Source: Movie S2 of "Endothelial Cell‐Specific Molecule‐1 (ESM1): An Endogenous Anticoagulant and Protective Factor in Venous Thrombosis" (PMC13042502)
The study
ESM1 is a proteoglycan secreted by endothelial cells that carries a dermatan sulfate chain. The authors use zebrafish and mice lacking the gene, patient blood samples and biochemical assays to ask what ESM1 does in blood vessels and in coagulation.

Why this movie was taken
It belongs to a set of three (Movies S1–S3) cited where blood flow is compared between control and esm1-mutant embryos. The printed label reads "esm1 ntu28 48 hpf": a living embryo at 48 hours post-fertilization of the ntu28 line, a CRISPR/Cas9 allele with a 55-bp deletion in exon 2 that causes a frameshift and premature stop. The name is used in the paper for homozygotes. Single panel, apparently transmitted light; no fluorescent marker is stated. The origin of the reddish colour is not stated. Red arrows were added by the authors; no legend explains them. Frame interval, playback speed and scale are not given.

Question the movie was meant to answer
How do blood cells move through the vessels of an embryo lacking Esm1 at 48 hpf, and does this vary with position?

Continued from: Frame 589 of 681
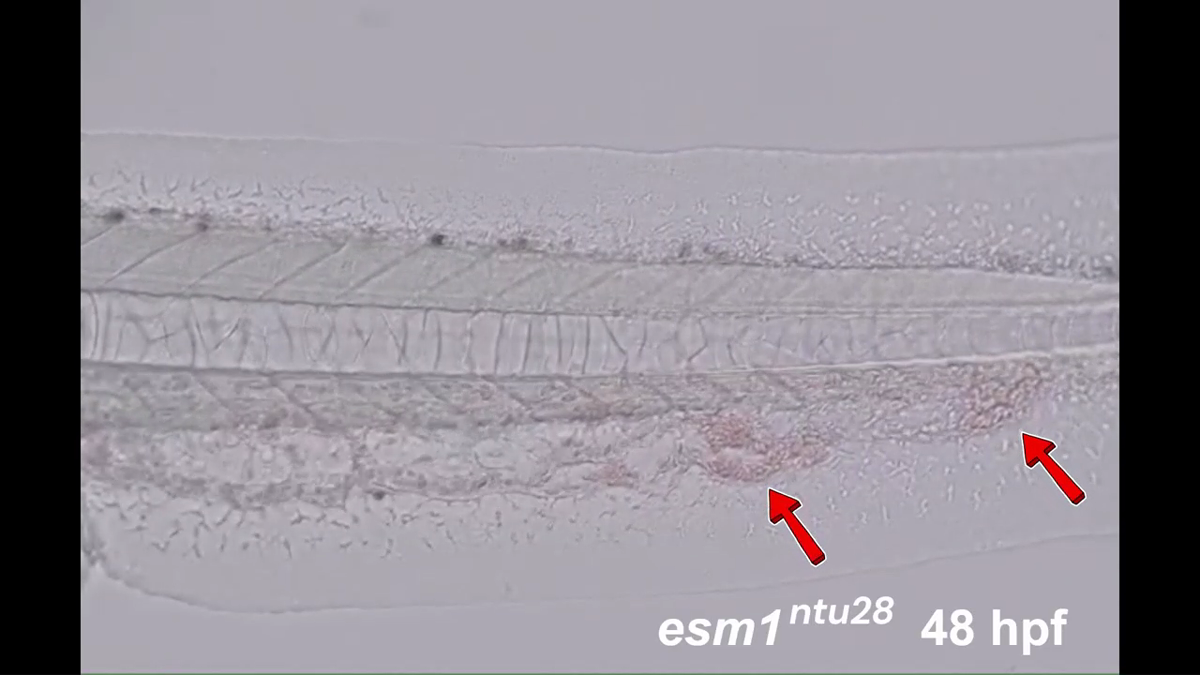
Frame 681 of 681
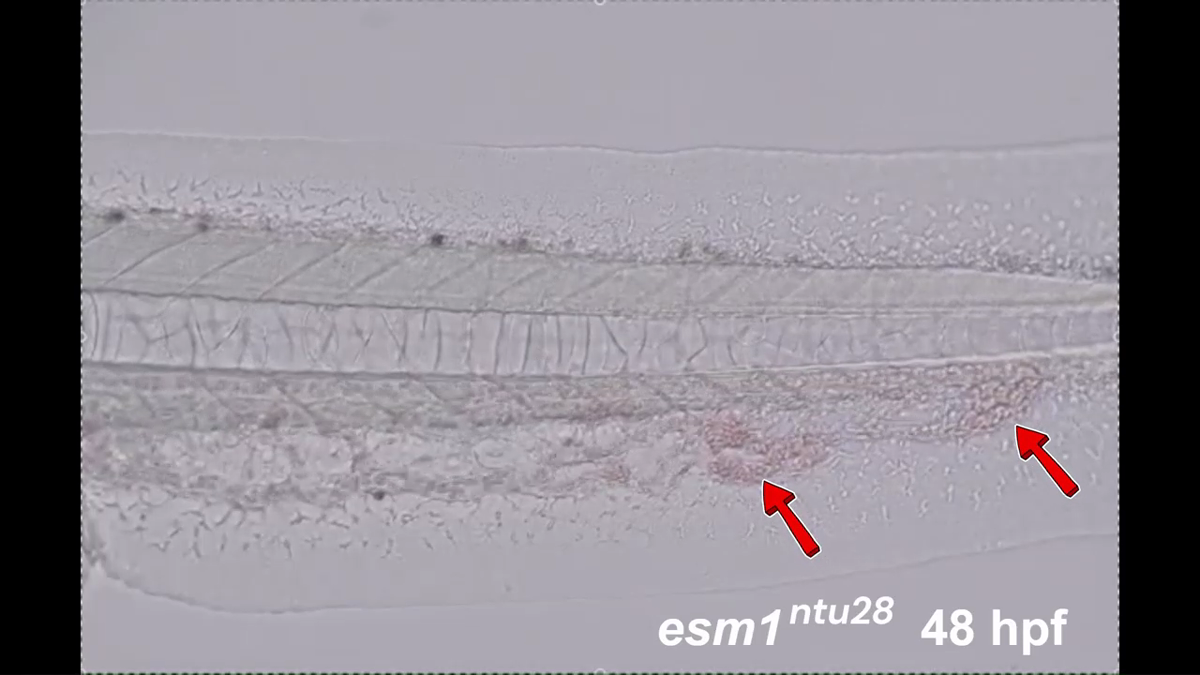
The side branch reopens. From about frame 600 erythrocytes stream from the plexus side past the shrunken cluster and on into the vein, leaving a small residual clump against the wall. The blockage was therefore reversible, as expected for a loose aggregate or partial plug that gave way. What released it, whether pressure behind it, cells peeling off or a change in the vessel, cannot be seen.

The two arrowed sites do not clear with it. Tail-tip cells end the movie in nearly the arrangement they had early on, while arterial blood still rounds the tip beside them. The posterior plexus cells still enclose the same pale island, with only slight shifts. The artery and ventral vein are still flowing in the normal directions. Blood cell behaviour thus differs sharply with position: free flow in the main loop, intermittent passage in one side branch, and persistent lodging in two patches. The repeating motion of the authors' arrows is not a heartbeat. Clotting, adhesion and channel shape remain unseparated, as does their link to lost Esm1.

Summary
In a two-day-old zebrafish tail, the heart drives erythrocytes through the caudal artery to a turn near the tip, and they return through the caudal vein and its ventral plexus. In this esm1 mutant that loop works throughout the movie: blood runs tailward in the artery, rounds the tip and returns trunkward, crossing a muscle segment in roughly 20 frames near the trunk and about half as fast nearer the tip. Against this stream, probable erythrocytes stay lodged at two sites. The patch by the arterial turn keeps its cell pattern as firmly as still skin, and the posterior plexus cells hold their outline around a pale island with slight shifts. A third, smaller cluster in a side branch creeps trunkward, loosens at about frames 290–330, stops the flow ahead of it until about frame 600, then lets cells stream past. Changes in faint tint elsewhere also occur in the bloodless notochord, so they do not show blood moving. Real times are unknown because no frame interval is given.

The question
The movie answers directly: blood cells circulate, and their behaviour depends strongly on position. They flow freely in the artery, turn and main vein, pass intermittently through one side branch, and are held at the tail-tip patch and posterior plexus. The supplied kymograph crosses the tail and cannot show this; lines along the vessels show opposite, continuous streams. In the control movie the same loop flows and no comparable dense tinted masses are visible; in the movie of the second allele, ntu29, three arrowed tinted patches are present. That links the accumulations with the mutants, but there is one embryo per movie, lighting differs, and flow speeds cannot be compared without frame intervals. Nothing here reports fibrin, thrombin or vessel walls, so clotting, cell adhesion and narrow channels remain unseparated.

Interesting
First, one side branch plugs and reopens while the main vein flows. In zebrafish lacking smarca5, erythrocyte clumps migrate or break off at first, and larger ones finally lodge in the vein (PMC8594921). The mobile cluster and the lodged patches here could be such stages. Confidence is high for the sequence and low for the shared cause; labelled erythrocytes followed for hours would show whether mobile clumps become lodged ones.

Second, the tail-tip cells stay fixed although arterial blood rounds the tip beside them. An aggregate, or cells wedged in a bypassed pocket, could do this. Confidence is high that they are fixed and low for why. The direct thrombin inhibitor argatroban partly prevented clots in smarca5 mutants (PMC8594921); testing it here, with labelled fibrinogen, would show whether thrombin is needed.

Third, both the plexus cells around the pale island and the plugged branch lie off the main stream. By 48 hpf most circulating cells are normally restricted to the artery and the most ventral venous branch, while redundant loops regress (PMC10706262). Mutant cells may lodge in channels that are losing flow, or lodging may itself divert the flow. Confidence is low; labelled endothelium and erythrocytes in mutants and siblings would show which comes first.

